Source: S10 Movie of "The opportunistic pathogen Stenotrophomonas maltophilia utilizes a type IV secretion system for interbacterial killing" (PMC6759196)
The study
The authors examine the secretion system and its candidate effector proteins. One of these, Smlt3024, has unknown function. To study it, they put its gene, with a PelB signal that directs the protein to the periplasm, under an arabinose-inducible promoter (plasmid pBRA) in E. coli and film single cells.

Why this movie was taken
It is the empty-plasmid control for that series. The E. coli cells carry pBRA without the Smlt3024 gene and are on agar with 0.2% L-arabinose, the sugar used as inducer. No other species is present. Single panel, greyscale, apparently phase contrast (cells dark on a grey background); no fluorescent marker is mentioned. One image every 10 min; the printed clock starts at 0 min and the last frame appears to read 500 min (partly hard to read, but 51 frames fit this). Scale bar 5 µm. The methods give 37 °C for E. coli imaging.

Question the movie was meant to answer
How do the growth, division, size and shape of individual E. coli cells carrying the empty plasmid behave over time on arabinose?

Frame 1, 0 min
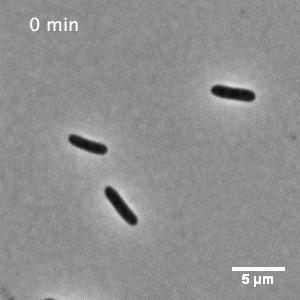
Each E. coli cell is a rod enclosed by an inner membrane, a thin peptidoglycan wall and an outer membrane, with the periplasm between the two membranes. Turgor presses on the wall. In E. coli generally, MreB-guided synthesis inserts new wall along the sides, so cells lengthen at nearly constant width. FtsZ then assembles at midcell, and its division machinery builds a septum between the segregated chromosomes.

Arabinose binds AraC and switches on the plasmid's promoter, but here no Smlt3024 gene lies behind it. The cells therefore carry the cost of the plasmid and the exposure to the sugar without the periplasmic protein. Their growth, division and shape provide the baseline for judging any effect of Smlt3024.

At the start, three well-separated founders lie on the agar, with a fourth just reaching the lower edge. The three are smooth, straight to slightly curved rods, about 4–4.5 µm long and 1 µm wide, so wall synthesis has been keeping their shape. Their uniformly dark, phase-dense bodies indicate retained cytoplasm, with no sign of lysis, bulging or filamentation. None has a clear midcell constriction, though the rightmost is faintly narrowed at its middle and may be preparing to divide. One frame cannot show whether they are already growing or still in lag.

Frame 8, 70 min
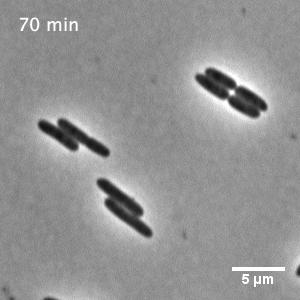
The founders are growing and dividing without an obvious lag, all of them lengthening within the first 10–20 min. The rightmost founder, suspected of preparing to divide, was indeed doing so: it constricts at midcell by 10 min, its daughters look separate by 20 min, and both divide again by about 70 min, giving four cells. That is a cycle of roughly 40–50 min. The other two founders divide once, around 40 min, and one daughter already has a new midcell constriction at 70 min, so the lineages differ mainly in cell-cycle stage.

The cells lengthen at nearly constant width, and the divisions fall near midcell, consistent with balanced side-wall and septal synthesis. Daughters first lie end to end, then slide side by side, between 50 and 60 min in the two later pairs. Probably, elongation against agar friction buckles the weakening polar link. All remain dark, smooth rods without lysis or bulging, so arabinose with the empty plasmid permits normal early proliferation.

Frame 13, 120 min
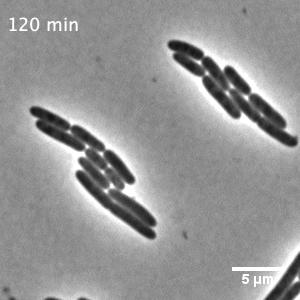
Growth and division remain rapid, as the three tracked lineages go from 8 to about 17 cells in 50 min, but division timing varies more between cells. In the rightmost lineage, all four cells elongate until about 90 min, then divide between 100 and 120 min to give eight, so sister cycles are still close in phase.

In the middle lineage, one sister splits by 100 min into a shorter and a longer daughter. The other keeps elongating at normal width from about 5.5 to 9.5 µm without completing a division since about 40 min. Its wall synthesis and growth are therefore intact; septation is probably just delayed. This weakens my earlier view that lineages differ mainly in cell-cycle stage, and shows that even empty-plasmid cells on arabinose can become long.

The left and middle microcolonies meet by 110–120 min as elongating cells push one another along. Cells at the junction look paler, perhaps a phase effect of crowding; one divided between 110 and 120 min, arguing against lysis.

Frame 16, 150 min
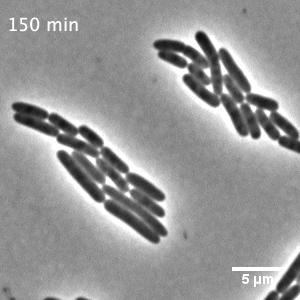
The delayed septation in the long cell proves reversible: it divides near its middle by 130 min, supporting my view that only division lagged. Its daughters, born about 5 µm long, reach about 6 µm without a clear new constriction, and a neighbouring cell is about 7 µm, so the length excess is not erased in one cycle.

Elsewhere growth continues, from 17 to about 26 cells in 30 min, a doubling time near 50 min. In the rightmost lineage the near-synchrony breaks down: five of eight cells divide by 150 min and a sixth is constricted, while two keep elongating, one past 6 µm. That spread is probably ordinary variation in birth size and division timing.

The two short, paler daughters at the junction lengthen from about 2.5 to 4 µm, so paleness does not mean a failing wall or envelope. In the rightmost colony, cells tilt out of their file from 130 min onward, probably buckled by elongating neighbours. No cell bulges or lyses.

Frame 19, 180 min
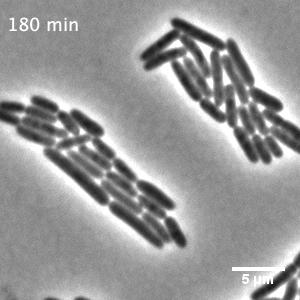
The cells keep growing exponentially, from about 27 to roughly 40 in 30 min, so the doubling time is still near 50 min after three hours on arabinose. Delayed septation resolves again: the rightmost colony's cell longer than 6 µm splits by 160 min, and the roughly 7 µm cell in the merged colony divides by 180 min. The previously delayed cell's daughters now differ: one reaches almost 8 µm undivided, while its sister stays near 6.5 µm. That apparent elongation pause is unexplained, so control cells themselves vary in both septation and growth.

Newly separated daughters pivot at their shared poles. One swings outward in the rightmost colony and another lies crosswise in the merged colony, where files are becoming stacked rows. Probably, elongation pushes crowded cells until these weak joints buckle.

Cells that were dark look paler once enclosed, and pale cells still divide, favouring a phase effect of crowding. None bulges or lyses.

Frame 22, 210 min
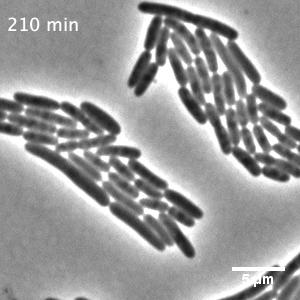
Growth continues but becomes uneven. The rightmost colony goes from about 19 to 31 visible cells, while the merged colony gains only a few, although some cells there may leave the field. Both cells on the rightmost colony's outer arm divide by 210 min, and its pale enclosed cells also divide, so paleness alone does not mark arrest.

The merged colony's long cell extends from about 7.6 to 9.5 µm without dividing, and a cell at the rightmost colony's edge from 5.5 to 9.5 µm, with at most a faint midcell narrowing. Wall growth is again outpacing septation.

The long cell's sister still stays near 6.4 µm, and several pale neighbours beside it barely lengthen, so that pause is not confined to one cell. Shared ancestry, plasmid burden or local conditions could explain it; Smlt3024 cannot.

In the merged colony, the crosswise cell elongates to about 5.5 µm. Cells at the free end splay apart, then realign by 210 min, probably as growth stress buckles and reorders loose contacts. No cell bulges or lyses.

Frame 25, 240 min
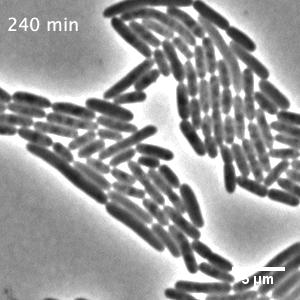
Filamentation again proves reversible in one lineage, while in another growth stalls and even reverses. The 9.5 µm cell at the rightmost colony's edge divides near its middle by 220 min. One daughter divides again within 20 min, the other reaches about 8.5 µm undivided. Such a quick second division suggests that chromosome replication had kept pace in the filament and only septation lagged.

The merged colony's long cell peaks near 9.7 µm at 220 min, then shortens to about 9 µm by 240 min without dividing; its sister gains little. Shortening points to more than slowed wall synthesis, perhaps falling turgor. Both border open agar, so local nutrient shortage is an unlikely cause; an inherited defect or plasmid burden is possible. They remain dark rods, but darkness alone does not prove an intact envelope: some osmotically burst E. coli leak cytoplasmic protein yet stay phase-dark [PMC3869158].

A dark cell about 1 µm wide at the merged colony's margin, descended from the left founder and undivided since about 140 min, also slows, from 4.3 to only about 4.6 µm. Around them the colony rises from about 26 to 39 visible cells, so there is no general arrest. The crosswise cell divides by 220 min, and its longer daughter grows from about 4 to 5.5 µm or more. Elongation also drives the rightmost colony's outer arm into the merged colony, where a newborn daughter pivots, probably under contact pressure.

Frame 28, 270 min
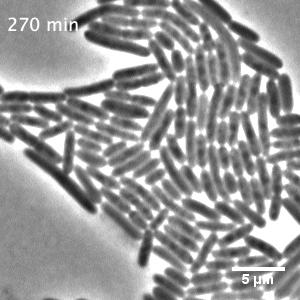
The stalled lineage produces the first probable death. The dark sister of the long cell, about 7 µm long at 240 min, is gone by 250 min, leaving only a faint smear along the colony edge, and a pale neighbour now borders the agar there. Sudden lysis fits best: a broken envelope loses turgor and cytoplasm, and with them phase contrast. Displacement out of focus is less likely given the residue.

In the same ten minutes the long cell becomes darker and shortens a little further, to about 8.7 µm, and it then neither lengthens nor divides. Lost turgor with a denser cytoplasm would do this, so it too may be damaged, though it keeps its rod outline. A defect shared by descent is plausible; Smlt3024 cannot be the cause. Yet the broad, dark cell descended from the left founder has also stopped, staying near 4.5 µm long and 1 µm wide while cells around it divide. Arrest is therefore not confined to one family.

Elsewhere proliferation is robust. The colonies' expanding fronts close most of the open agar between them, and pivoting cells leave small angled gaps where differently oriented files meet. Dark front cells turn paler as neighbours enclose them, again favouring a crowding effect. A short cell turned crosswise beside the long one grows from about 2.5 to 4 µm.

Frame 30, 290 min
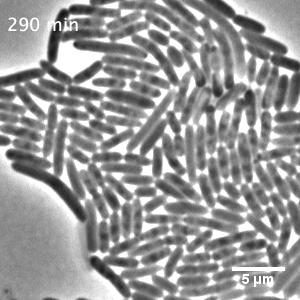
The colony is probably becoming multilayered. In the rightmost colony's crowded interior, small dark patches at 280 min become dark poles on pale, streaked cells by 290 min. Cells stacked over one another fit best: once neighbours block sideways expansion, continued elongation can push poles up or under. Local envelope damage could also alter contrast, but no cell leaves a lysis residue.

At the edge, a bridging cell about 5 µm long divides by 280 min and its daughters fold inward into a V, probably because compression buckles the fresh polar joint. A cell tip from the upper front turns down to meet them, enclosing a pocket of bare agar by 290 min.

The stalled cell remains intact and near 9 µm, but bends, probably passively as growing neighbours push it. Beside it, the crosswise cell grows from about 4 to 5 µm, while an oblique neighbour rotates parallel to it, reaches about 5 µm and narrows at midcell. The stall is therefore not simply local starvation.

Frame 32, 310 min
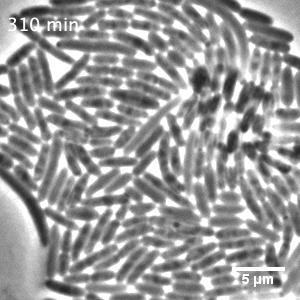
The crowded interior of the rightmost colony is buckling out of the monolayer. The few dark poles at 290 min become irregular dark clumps by 300 min and a broad patch of short, dense bodies by 310 min, the largest nearly round. Cells tilted or stacked over neighbours, which lengthens the optical path, fit best. In other E. coli microcolonies under agar, in-plane growth builds compression until cells lift the agar and invade a second layer. Local death cannot be excluded because individual cells there can no longer be followed. Smaller overlaps, with smudged outlines, also appear in the merged colony by 310 min, so crowding is spreading.

At the edges, growth still pushes outward. The upper front's cell swings inward and the bare-agar pocket shrinks to a small triangle. The stalled cell stays intact and near 9 µm at 300 min, then is carried partly out of view. Beside it, the crosswise cell grows from about 5 to 6.3 µm, again showing the stall is not shared by its neighbours.

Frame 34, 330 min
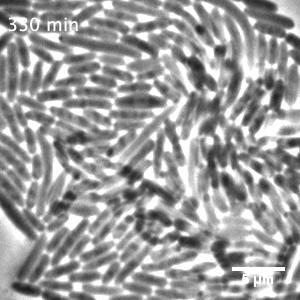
The stacking now sweeps through the crowded centre of both colonies. In the rightmost colony, the dense bodies appear by 320 min as mostly normal-width rods lying over paler ones, which makes widespread death unlikely there, although a few deaths could be hidden. In the merged colony, only scattered dark poles are visible at 320 min, but ten minutes later a band of overlapping dark bodies crosses its middle. A stack of pale, parallel rods blurs as dark bodies appear beside it, probably because buckling shifts the cells out of the focal plane.

The outer rim stays a single layer of clear rods. There cells can still push outward, so in-plane compression is probably lower. Growth also closes the bare-agar pocket.

What is probably the stalled cell, bent at 310 min, straightens by 320 min as it slides out of view. That fits an elastic wall flexing under its neighbours' pressure. Beside it, the crosswise cell reaches about 8 µm undivided, so elongation again outpaces septation. The broad arrested cell in the merged colony is still about 4.5 µm long at 330 min, now over three hours without a division. A short, broad cell near the stacking front, as dark as its neighbours at 320 min, turns paler by 330 min; damage or a change of plane could do this. No clear lysis is visible.

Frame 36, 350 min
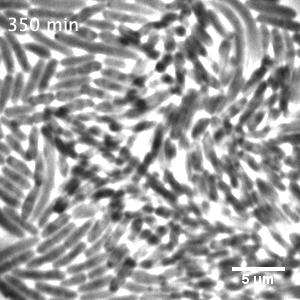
The buckling front is advancing outward from the colonies' crowded interiors. At 340 min the merged colony's parallel rows are still mostly intact beside the stacked zone. By 350 min their inner half breaks up into short, dense bodies, and near the upper rows several become round and about one cell wide. These are probably rods tipped nearly upright and seen end-on, rather than cells rounding up, because obliquely lying rods of normal width surround them.

Beside the centre, long pale cells smear out and a bright pocket replaces them. A shift out of focus, with halos from overlying cells, fits best, but hidden lysis is possible. The short, broad cell that had turned pale fades further while lying in place, from a pale rod about 3 µm long at 340 min to a faint oval by 350 min. Rods beside it stay sharp, so focus alone explains this poorly; gradual loss of cytoplasm through a damaged envelope is plausible, though burial under the upper layer cannot be excluded.

The outer rows remain a single layer and still expand, covering most of the remaining agar at the lower rim, where two rods swing round as the front advances. One straight cell in the upper rows stays undivided near 8 µm.

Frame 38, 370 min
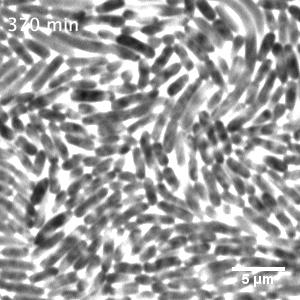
The colony is settling into a layered mat: most of the tipped bodies give way to rods lying nearly flat. At 360 min the centre mixes upright, round profiles with oblique rods. By 370 min clear, normal-width rods fill it, many in small aligned groups. This supports my view that the round bodies were tilted cells, not dying ones. Probably, continued growth lifts the agar enough for cells to lie down in the upper layer, although a focus shift toward that layer could contribute.

Stacking also spreads into the outer left and lower rows, which blur and overlap. The pale pair there disappears among darker rods, so burial or lysis cannot be distinguished. The broad cell that had been fading leaves only a faint ghost in a bright gap at 360 min and nothing by 370 min, which makes lysis the more likely reading for that one.

Many visible rods now measure only about 2–3.5 µm, against 4–4.5 µm for the founders. Division at smaller size as nutrients or oxygen dwindle is possible, but residual tilt also foreshortens cells. Long cells persist in the upper rows, including the one of about 8–9 µm, whose one end now looks darker, through an overlap or a forming division.

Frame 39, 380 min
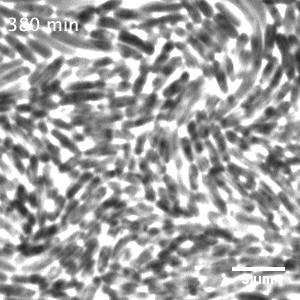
The layered mat persists, but its cells are seen less clearly. Many of the separate, flat rods at 370 min give way to overlapping rods and dark clumps, most clearly across the left and lower parts of the colony. Sharpness falls across the field, so a shift of focus between layers probably accounts for much of this, and the change is weak evidence that the mat itself is breaking up. Continued elongation may also push cells over one another, but single cells there can no longer be followed.

The upper rows are calmer: several rods keep their place and a bundle of long cells still curves round together. The 8–9 µm cell I flagged now shows as a rod of about 5.5–6 µm with a separate short rod in line beyond it. Their outer pole lies where the single cell's pole lay at 370 min, so a late, off-centre division is at least as likely as an overlap.

Bright pockets open among the jumbled rods, probably gaps or halos. Visible cells keep normal width without bulging, but hidden lysis cannot be excluded.

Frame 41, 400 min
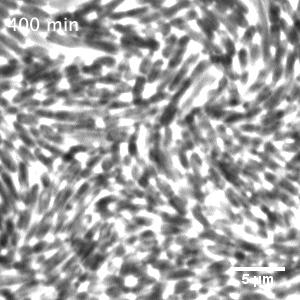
The colony persists as a layered mat in which cells lie in locally aligned patches. By 390 min clear, nearly flat rods are visible again across most of the colony, then by 400 min they overlap and blur once more. Such rapid reversal fits a changing focus between layers better than repeated buckling. Real shifting of cells probably adds to it.

Rods run side by side in the left-centre rows, lie obliquely in the lower left, and fan out on the right. In other dense colonies, growth and steric contact align rods this way, with bends and gaps where patches meet.

At 390 min many flat-looking rods are only about 2–3.5 µm long, so tilt alone probably does not explain their shortness; division at smaller size as resources dwindle becomes more plausible, though overlaps can hide poles. Longer pale cells persist in the upper bundle. No cell clearly bulges or lyses, but growth rate can no longer be measured.

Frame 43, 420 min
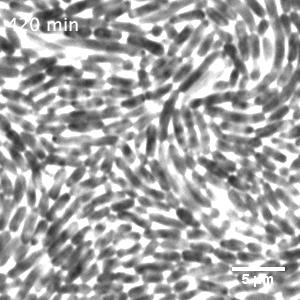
The colony remains a mat of intact rods, still shifting slightly, and the locally aligned patches become clearer. In the lower left, the blurred clump of overlapping bodies at 400 and 410 min gives way by 420 min to oblique, side-by-side rods of normal width, so it was not a site of mass lysis. Because most of the colony sharpens at once, focus probably explains much of this. Rods do seem to move: two central ones, about 5 µm long, now meet at an angle, probably pushed by neighbours or by slow growth.

Many rods are about 2–3.5 µm, now in clearer outline, which strengthens the case for real shortening through division at smaller size, probably as nutrients or oxygen dwindle. Size control still varies, as a rod of roughly 8 µm lies in the upper rows.

Pale, smeared profiles persist beside the central rods and in bright gaps. They could be cells in another layer or lysed ghosts. No cell clearly bulges or bursts.

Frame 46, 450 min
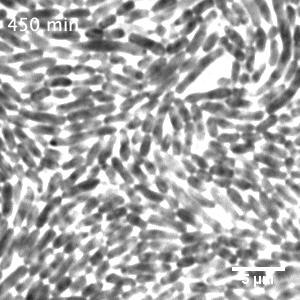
The crowded cells probably keep dividing at a reduced size, while the mat shifts slowly. Below the oblique central rod, a fan of side-by-side rods about 3–4 µm long at 420 min shows mostly shorter profiles, about 1.5–2.5 µm, lying end to end by 450 min. Septation without much regrowth would produce this, and E. coli generally shortens this way on entering stationary phase, but tilt or overlap could mimic it. Near the top, rods come to occupy a formerly bright gap, so cells are still being rearranged.

Beside the oblique rod, the pale, smeared material fades and leaves a nearly clear gap. A dispersing lysed ghost is plausible, though a cell leaving the focal plane would look the same; similar pale profiles persist nearer the centre.

Rods blur and overlap across the mat at 440 min, then reappear at normal width, which again fits focus rather than mass damage. No cell clearly bulges or bursts.

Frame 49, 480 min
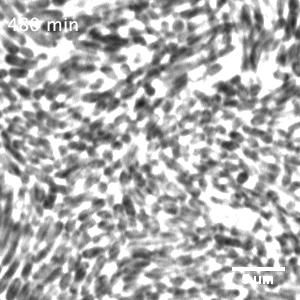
The mat changes appearance abruptly, probably because another layer or tilted cells come into view. At 460 and 470 min most cells can still be read as rods about 2–3 µm long in aligned patches, but by 480 min short or nearly round profiles, about 1–1.5 µm across, fill the centre. Cells could not all divide down to that size within ten minutes, so most are probably rods tipped toward upright, or a different layer brought into focus; whether cells are also still piling up cannot be told. This makes my 450 min inference of continued division at reduced size less secure, because tilt can evidently produce the same shortening.

Lower left, oblique rods still lie side by side, and long cells persist near the top, so the cells have not rounded up colony-wide. The oblique rod bordering the upper gap becomes hard to distinguish by 480 min as dark cells appear around it.

Pale cells in the lower right gap fade and leave it clearer; lysis or a change of plane would explain this equally well. A ring-like profile near the top could be an end-on rod or a damaged, rounded cell.

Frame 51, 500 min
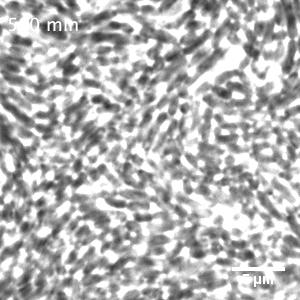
The mat stays crowded, and the nearly round profiles seen in its centre at 480 min were not a lasting change in cell shape. Short profiles persist at 490 min, but by 500 min slender, side-by-side rods about 2–3 µm long run obliquely through the upper centre. Meanwhile, the aligned lower-left rods give way to overlapping short bodies and bright gaps. This exchange fits tilting and changing focus between layers better than rounding or division.

The upper gap narrows as its bordering bundle disappears and curved rods appear beside it, probably through passive pushing or a new plane. Pale bodies reappear in the lower-right gap, weakening the lysis reading there.

Overall, empty-plasmid cells on arabinose proliferate mostly as normal-width rods. A minority become filaments or stop growing, including members of two founders' lineages, and one cell almost certainly dies early, with a second possible loss later. Late growth and viability remain unresolved.

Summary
Each E. coli cell grows by inserting new wall along its sides under turgor, then divides by building a septum near midcell. Arabinose should activate the plasmid's promoter, but no Smlt3024 gene lies behind it. The founders, about 4–4.5 µm long at 0 min, elongate within 10–20 min and proliferate with a doubling time near 50 min to at least 180 min. Width stays nearly constant, but division timing varies: some cells exceed 9 µm before dividing (130 and 220 min). In one lineage a cell stops near 9.7 µm at 220 min, then shortens to about 8.7 µm and darkens by 250 min, while its sister probably lyses between 240 and 250 min. A cell from another founder stops near 4.5 µm and does not divide between about 140 and 340 min. Elongation pushes and pivots neighbours, merging the microcolonies. From about 280–290 min, cells in the crowded interior begin to tilt and overlap, probably because compression buckles the monolayer; by 330–350 min stacking spreads outward. Beside it one broad cell fades away (330–370 min), possibly a second lysis. Afterwards the colony is a multilayered mat of locally aligned rods. Many look only 2–3.5 µm long, but tilt, overlap and changing focus make late size, growth and viability uncertain.

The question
The movie answers it partly: clearly until about 300 min, poorly after 330 min. Early on, empty-plasmid cells on arabinose grow without obvious lag, divide mostly near midcell and remain smooth rods about 1 µm wide, without bulging or rounding (0–270 min). Length varies, with filaments that can resolve by division (120–130 and 210–220 min), arrested cells in two lineages (from about 220 min) and one probable lysis (250 min). Occasional long, arrested or dying cells therefore belong to the control background. Later frames (350–500 min) still show rods, but single cells cannot be followed. In the companion movies, cells carrying the Smlt3024 plasmid on glucose also fill the field and stack by about 320 min, whereas on arabinose they still form small, separate microcolonies of short rods at 500 min. The empty-plasmid control therefore argues that arabinose itself does not cause that slow growth, although counts from more founders are needed.

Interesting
1. One delayed cell's daughters both stop; one probably lyses and the other shrinks and darkens while neighbours grow. Inherited damage or plasmid burden could explain this, but an unrelated cell also arrests, so descent is not the only possibility. The arrests are clear, their cause is not. Lineage tracking with propidium iodide and an SOS reporter, with and without plasmid or arabinose, would test it.

2. Elongation sometimes outpaces septation; after one filament divides by 220 min, a daughter divides again within 20 min. Chromosome replication may have continued while septation lagged. The delay is clear, its mechanism a guess. Imaging labelled FtsZ and nucleoids would show whether Z-rings or segregation fail.

3. Stacking begins inside the colony while the rim stays one layer, suggesting that growth pressure drives the second layer, as in other E. coli microcolonies, which invade agarose near their centre [PMC4208374]. Confidence is moderate. Confocal z-stacks on agars of different stiffness would test this, and also show whether the late short rods are truly shorter or merely tilted.

